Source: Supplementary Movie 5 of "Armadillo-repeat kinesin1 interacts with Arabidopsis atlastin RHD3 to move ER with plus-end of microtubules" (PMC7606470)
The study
The authors work with Arabidopsis thaliana seedlings and tobacco leaf cells. They ask whether, and how, the microtubule system and the proteins that shape the endoplasmic reticulum (ER) work together, using mutants, live imaging and protein interaction tests.

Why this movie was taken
It follows two proteins together in one growing Arabidopsis root hair. gARK1-GFP is the kinesin ARK1, a known microtubule plus-end protein, expressed from its own promoter. RFP-RHD3 is an atlastin-type GTPase of the ER that fuses ER tubules. The plants come from a cross of ren9-1 (an ark1 mutant) carrying gARK1-GFP with rhd3-1 carrying RFP-RHD3; offspring with wild-type root hairs were imaged. No drug treatment is mentioned. The movie is a single merged panel at the middle plane of the hair, with the tip pointing right. Green is most likely gARK1-GFP and magenta RFP-RHD3 (colours inferred, not labelled). There are 60 frames; frame interval and scale are not given.

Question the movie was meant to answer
At the middle plane, where is each protein in the root hair, and how do the two signals relate over time as the hair elongates?

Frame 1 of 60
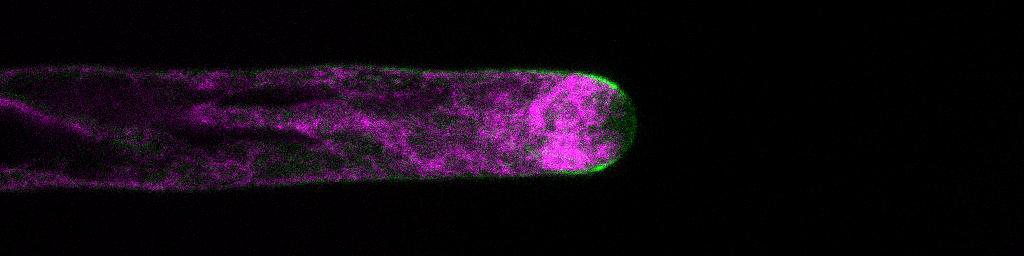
A root hair is a single epidermal cell that elongates only at its tip, where secretory vesicles add membrane and wall material at the apical dome. Cytoplasmic streaming, driven largely by actin and myosin, carries organelles through the shank, while cortical microtubules help keep growth straight. RHD3 fuses ER tubules into a connected network, and ARK1 is a kinesin that rides growing microtubule plus ends. Following both in one hair tests whether ER shaping and microtubule dynamics share a territory near the growing tip.

The hair is polarised in the way expected of active growth, although one frame cannot prove elongation. If the inferred channel assignment holds, ARK1 lines the cortex and is most concentrated on the two shoulders of the dome, fainter at the extreme apex and along the shank, probably marking where many microtubule ends lie. RHD3-labelled ER is densest just behind the apex, curving around a dimmer patch, and leaves an ER-poor cap at the very tip that probably holds secretory vesicles. Farther back, ER-bearing cytoplasm runs in strands and a thin peripheral layer around dark spaces, most likely vacuole. The two proteins are therefore neighbours in the subapex, with ARK1 outside the main ER mass and little obvious overlap at this plane.

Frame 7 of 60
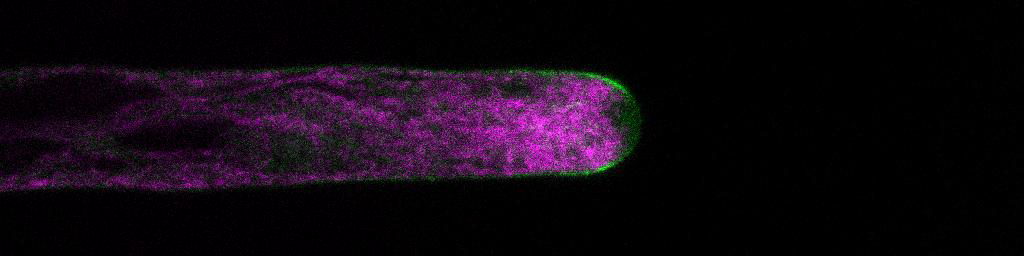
The hair is elongating: its apex creeps forward by about 4% of the hair's width in all, while the shank keeps its diameter. That supports the tip growth inferred earlier. ARK1 stays strongest on both shoulders of the advancing dome, so its cortical zone is probably renewed as new microtubule ends reach the fresh cortex. The zone is not fixed, though: the brighter shoulder loses about a fifth of its ARK1 by frame 4, and the other only about a tenth.

The ER turns over much faster than the cell grows. The RHD3-rich arc around the dim patch breaks up within a frame or two, and the mass is remodelled in every frame, ending more evenly spread but still behind an ER-poor cap. Streaming probably drives this, as the vacuolar spaces and strands in the shank also change shape.

Short ARK1 streaks recur in the cytoplasm from frame 3: one at the edge of the cap, then one angled to a shoulder in frame 4, and a nearly axial one inside the subapical ER by frames 6 and 7. They are possibly endoplasmic microtubules. This qualifies the earlier view of little overlap, though such dim signal cannot show binding.

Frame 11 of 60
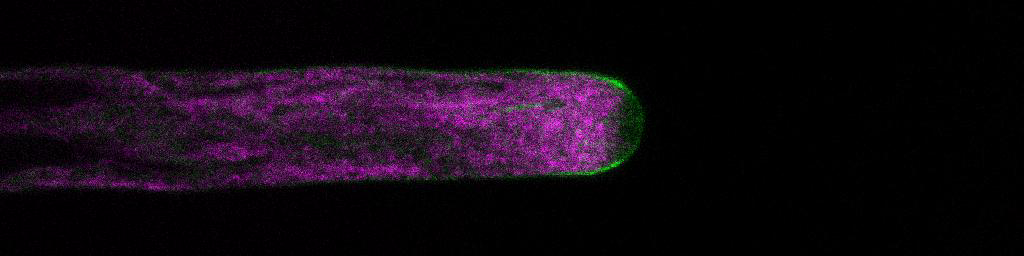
ARK1 now marks a filament inside the cytoplasm. By frame 11, a thin, nearly axial ARK1 streak, roughly a third of the hair's width long, lies within the subapical ER, where only short, faint streaks were seen before. It is probably an endoplasmic microtubule, or a bundle, with ARK1 at or near growing ends. It becomes clear only in this frame, so it could have grown there or swung into the focal plane. RHD3 lies along both sides, with a small ER-poor pocket at its tipward end; this shows proximity but not ER being pulled along it.

The apex advances only slightly, and ARK1 holds both shoulders, with a weaker haze filling the ER-poor cap, perhaps unbound protein. The ER mass behind the cap becomes less intense, while RHD3-rich strands become more prominent in the shank. There the dark, probably vacuolar spaces withdraw rearward or leave the plane, consistent with streaming redistributing ER.

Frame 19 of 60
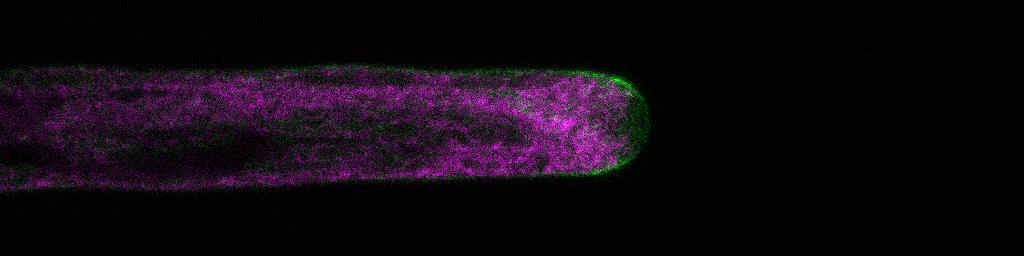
The ARK1-marked filament in the subapical cytoplasm becomes part of a kinked track tied to one shoulder of the dome. It is brightest and nearly axial in frame 12, then tilts toward the midline. In frame 13 a second, oppositely angled ARK1 streak appears nearer the tip. By frames 15 and 16 the two meet in a V, with one limb running to the shoulder and a faint axial tail trailing rearward. The kink moves back from the tip as it forms, and the V dims but can still be followed in frames 17 and 18, with remnants in frame 19. One microtubule or bundle may have buckled, or two may have met; loss of ARK1 or movement out of focus could explain the dimming.

Streaming could bend such a track. RHD3-labelled cytoplasm runs tipward along the flank opposite it by roughly two-fifths of a hair width per frame, while the flank beside it shows slower rearward drift. Dense ER borders the kink but is no denser along the track than beside it, so ARK1 is not seen to position it. Dark, probably vacuolar spaces extend along the shank, leaving more ER on its flanks.

The apex advances at close to its earlier pace. ARK1 keeps both shoulder zones, which dim by roughly a tenth to a fifth by frames 18 and 19.

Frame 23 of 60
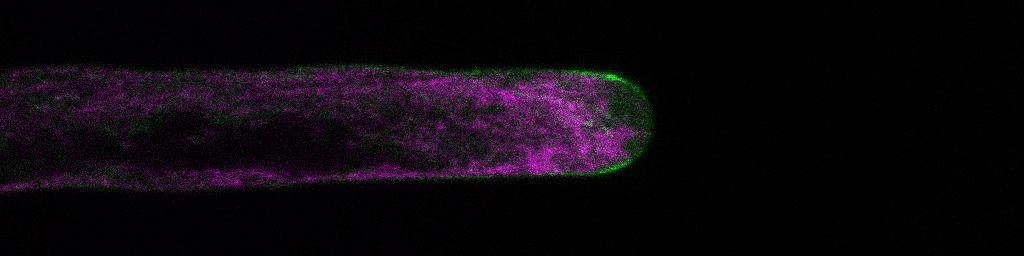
The kinked ARK1 track probably straightens rather than disappearing. Its wavy remnant lies along the same side of the subapical cytoplasm in frame 20, becomes nearly axial in frames 21 and 22, and then curves toward the midline. By frame 23 it ends in small ARK1 patches near the ER's tipward edge. A replacement track in the same lane is also possible, as the signal is too weak to follow a single plus end. Streaming could bend it.

The ER front changes shape faster than the tip advances. Dense ER near the midline becomes a transverse band in frame 20, then a broader mass. By frames 22 and 23 it reaches farther tipward on the flank opposite the track, leaving the ER-poor cap lopsided. ER density does not simply follow ARK1, so streaming remains a sufficient explanation. Behind it, a dark, probably vacuolar space spreads tipward through the shank, and RHD3-labelled ER there falls by about a quarter; fading of the fluorescence may contribute.

ARK1 persists on both shoulders with only small fluctuations, and slow growth continues.

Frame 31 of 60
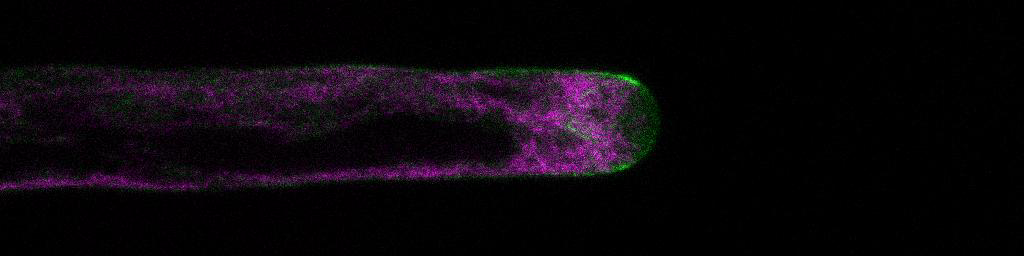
The subapical cytoplasm becomes a compact ER-rich block between the growing apex and an advancing dark space, probably the vacuole. The space's front moves tipward by about one hair width, while the apex gains less than a tenth of that. Streaming or vacuole reshaping must therefore dominate, although some of the space may have entered the focal plane. ER behind the block is confined to the flanks.

Another oblique ARK1 track, faint in frame 26, is clear in frame 27 and still visible in frame 31, nearer the tip and midline. Its rear end also shifts tipward, so tipward growth alone cannot explain the move; the microtubule may be carried by streaming, or ARK1 may occupy a moving stretch near its growing end. In frame 30, dense RHD3-labelled ER lies directly beside the track, the closest pairing so far, but this does not establish attachment.

The ER front is nearly transverse in frames 27 and 28, leaving a clear apical cap with diffuse ARK1. Cortical ARK1 persists on both shoulders, more strongly on one.

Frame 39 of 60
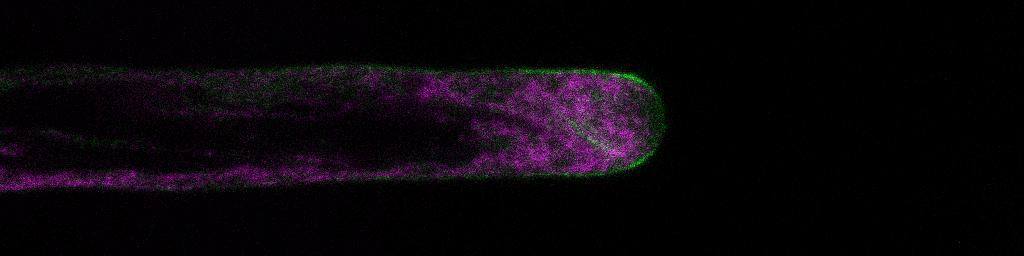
The vacuole-like space stops advancing and ER-bearing cytoplasm retakes the subapex. Its front moves tipward by only about a seventh of the hair's width until frame 35, squeezing dense RHD3-labelled ER toward one flank, then blurs in frame 36. By frames 38 and 39, ER strands arch across the former space, whose edge lies more than a quarter of a hair width behind its starting point. Streaming probably refills the region, as cytoplasm keeps moving tipward along one flank, although part of the vacuole may have left the focal plane. The apex gains only about a twentieth of the hair's width.

The oblique ARK1 track stays visible throughout this reshuffling, and so is more stable than the earlier kinked one. Its tipward end reaches close to one shoulder by frame 34; microtubule growth could do this, though tilting into focus remains possible. In frames 35 to 38 it looks broader and partly doubled, suggesting a bundle. A second, shorter ARK1 streak lies nearer the opposite shoulder in frames 31 and 32 and shrinks to a spot or short piece by frames 35 to 37, so more than one track can coexist. ER surrounds both but rearranges without following them.

By frame 39, ER extends farther into the dome, shrinking the ER-poor cap. ARK1 keeps both shoulders and outlines the apex as a thin rim.

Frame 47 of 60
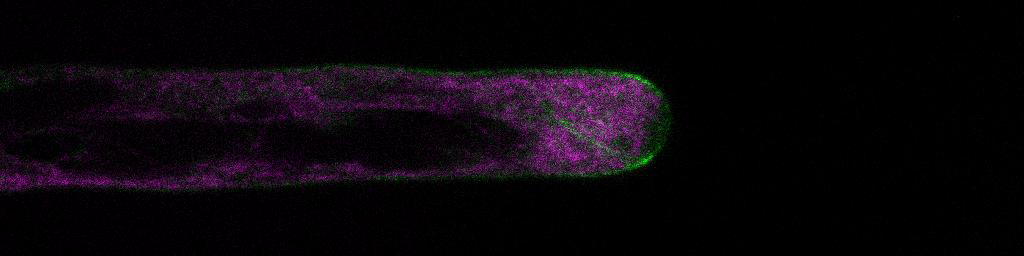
The oblique ARK1 track in the subapical ER persists, so this microtubule, or a bundle renewed along the same path, outlasts many rounds of ER rearrangement. It reaches close to one shoulder in frames 40 to 42, with a splayed rear end, grows fainter but remains traceable in frames 43 and 44, then is straight and clear again by frame 47, spanning about half the hair's width. In frame 45 a fainter branch angles off its rear end, as if a second microtubule joined there. The rear end also lies farther back by frame 47, so growth at the tipward end alone cannot explain the change; tilting into focus, bundling or new ARK1 loading are possible.

The vacuole-like space re-advances by about a third of a hair width by frames 44 and 45, mainly along the track's flank, then holds. RHD3-labelled ER lines its oblique edge, roughly parallel to the track in frame 44; shared streaming or geometry could align both. The ER front leaves a clear cap in frames 42 to 44, then enters one side of the dome deeply by frame 47.

Slow tip growth continues beneath persistent ARK1 shoulders. One had been brighter until now; by frames 45 to 47 the two are nearly equal.

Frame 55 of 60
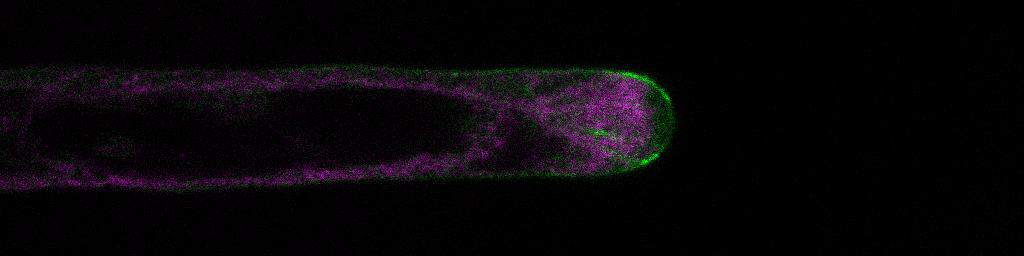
Streaming carries a bulge of RHD3-labelled cytoplasm tipward along one flank of the shank. It is distinct by frame 48, travels nearly two hair widths by frame 55, while the apex gains about 3% of one, and merges into an ER bridge across the hair. ER along the opposite flank drifts rearward meanwhile, so the cytoplasm appears to circulate up one side and down the other, one of the two streaming patterns described for root hairs (PMC3953408). The bridge separates a large, smooth vacuole-like space from a smaller dark pocket nearer the tip. ER still reaches deep into one side of the dome in frames 47 to 49 and close to the apex in frame 51. The subapical ER is then squeezed into a dense wedge that tapers rearward into strands, and the apical cap is clear again by frame 55.

The oblique ARK1 track remains long through frame 50, then splits into two prongs in frames 51 and 52, suggesting a bundle of several microtubules. A bright, straight piece stands out in frame 53. By frame 54 there are separate pieces, one pointing to the shoulder, and in frame 55 a short, bright streak lies in a locally ER-sparse line within the wedge. ARK1 may be concentrating near growing ends, although refocusing could also explain this. The two systems share territory here without evidence of attachment. Cortical ARK1 remains strong, and nearly equal, on both shoulders.

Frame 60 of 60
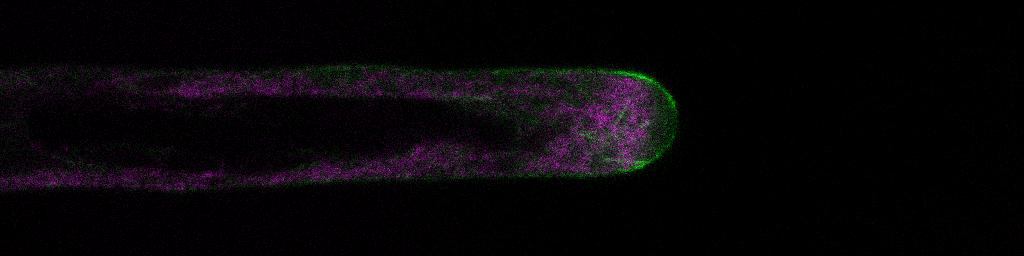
The subapical cytoplasm ends the movie with several short ARK1 tracks instead of one long one. The bright streak of frame 55 fades to a spot by frame 57, while an oblique track linking the ER to the nearby shoulder persists through frame 60. In frame 58 two pieces lie end to end along the hair axis; the rear one is still clear in frame 59 and weak by frame 60. A steeply angled streak on the opposite side emerges by frame 58 and remains through frame 60. Microtubule turnover or changing ARK1 loading could explain this, as could movement through focus. A faint ARK1 line also runs along the vacuole-like space's edge in frames 59 and 60, beside ER.

The RHD3-labelled wedge loosens into a broader, patchier mass as the bridge and small dark pocket disappear, probably through streaming. The apex gains only a few hundredths of a hair width; the ER-poor cap and ARK1 shoulders persist.

Overall, the proteins keep distinct main territories, cortical ARK1 and internal ER, but repeatedly share the subapical cytoplasm along ARK1 tracks. RHD3-labelled ER is on average no denser on those tracks than just beside them, so their proximity leaves interaction possible but unproven.

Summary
A root hair grows by adding membrane and wall at its tip while streaming circulates the cytoplasm behind. Over frames 1 to 60 the apex advances by about a third of a hair width at constant diameter, roughly a fifth more slowly after frame 47. If the inferred channels are right, ARK1 stays on the cortex at the dome's shoulders throughout. One shoulder is brighter until about frame 44; the two are then nearly equal until about frame 56. RHD3-labelled ER fills the subapex behind an ER-poor cap and rearranges much faster than the hair grows. For most of frames 7 to 55 it moves tipward along one flank of the shank, and it drifts rearward along the other, most clearly late, so the cytoplasm probably circulates. A vacuole-like space advances by frame 31, retreats by frame 39, returns in part by frames 44 and 45, and still fills much of the shank at frame 60, but never enters the dome. ARK1 also marks tracks, probably endoplasmic microtubules, inside the subapical ER. One appears by frame 11, bends into a V that reaches one shoulder in frames 13 to 18, and probably straightens by frames 21 and 22. A longer-lived oblique track is clear from frame 27 to about frame 50, then splits into short pieces by frames 54 to 60.

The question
The movie answers the location part clearly, given the inferred channels. At the middle plane, ARK1 lies mainly at the cortex, strongest on the dome's shoulders, with diffuse signal in the cap. RHD3 marks the internal subapical ER, shank strands and peripheral cytoplasm (frames 1, 31 and 60). It answers the relationship only partly. ARK1 tracks repeatedly run through RHD3-labelled ER (frames 11, 15, 30, 47 and 55), yet across the movie the ER is on average no denser on a track than just beside it. It is denser in some frames (30) and sparser in others (55). The two patterns advance together with the tip, but no ER tubule is seen being pulled, fused or attached. One noisy plane, with no stated interval or scale, cannot establish or exclude interaction. RHD3 signal also falls by more than half overall, through some mixture of fading and the vacuole filling the plane, so its absolute brightness late in the movie should not be read as ER loss.

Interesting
1. The ARK1 shoulders start unequal and become nearly equal around frames 45 to 56, while growth stays nearly straight. The brighter one loses about a fifth of its ARK1 by frame 4. Microtubule ends may redistribute around the dome, perhaps helping to hold direction. Confidence is moderate for the change and low for its function; focal drift and fading could contribute. Volumetric imaging with a tubulin marker, correlated with tip direction, would test it.

2. ARK1 marks long subapical tracks rather than only end-like spots; they kink, double and split, and one path persists for over twenty frames. It could be a bundle whose members turn over, or ARK1 could bind along the lattice. Confidence is high for persistence of the path and low for mechanism. Fast imaging with tubulin and EB1 markers, plus photobleaching of the track, would separate these.

3. ER enters the cap, most deeply in frames 47 to 51, while the tip keeps advancing, so brief ER entry may not stop growth. The vacuole-like space stays about a hair width or more behind the apex. In wild-type root hairs the vacuole keeps away from the tip, whereas in ark1 mutants the tonoplast sometimes protrudes into it (PMC3871054), so this hair behaves as if ARK1-GFP is functional. Confidence is moderate, from one hair. A vesicle marker, a tonoplast marker and growth tracking beside ark1 mutants would test it.

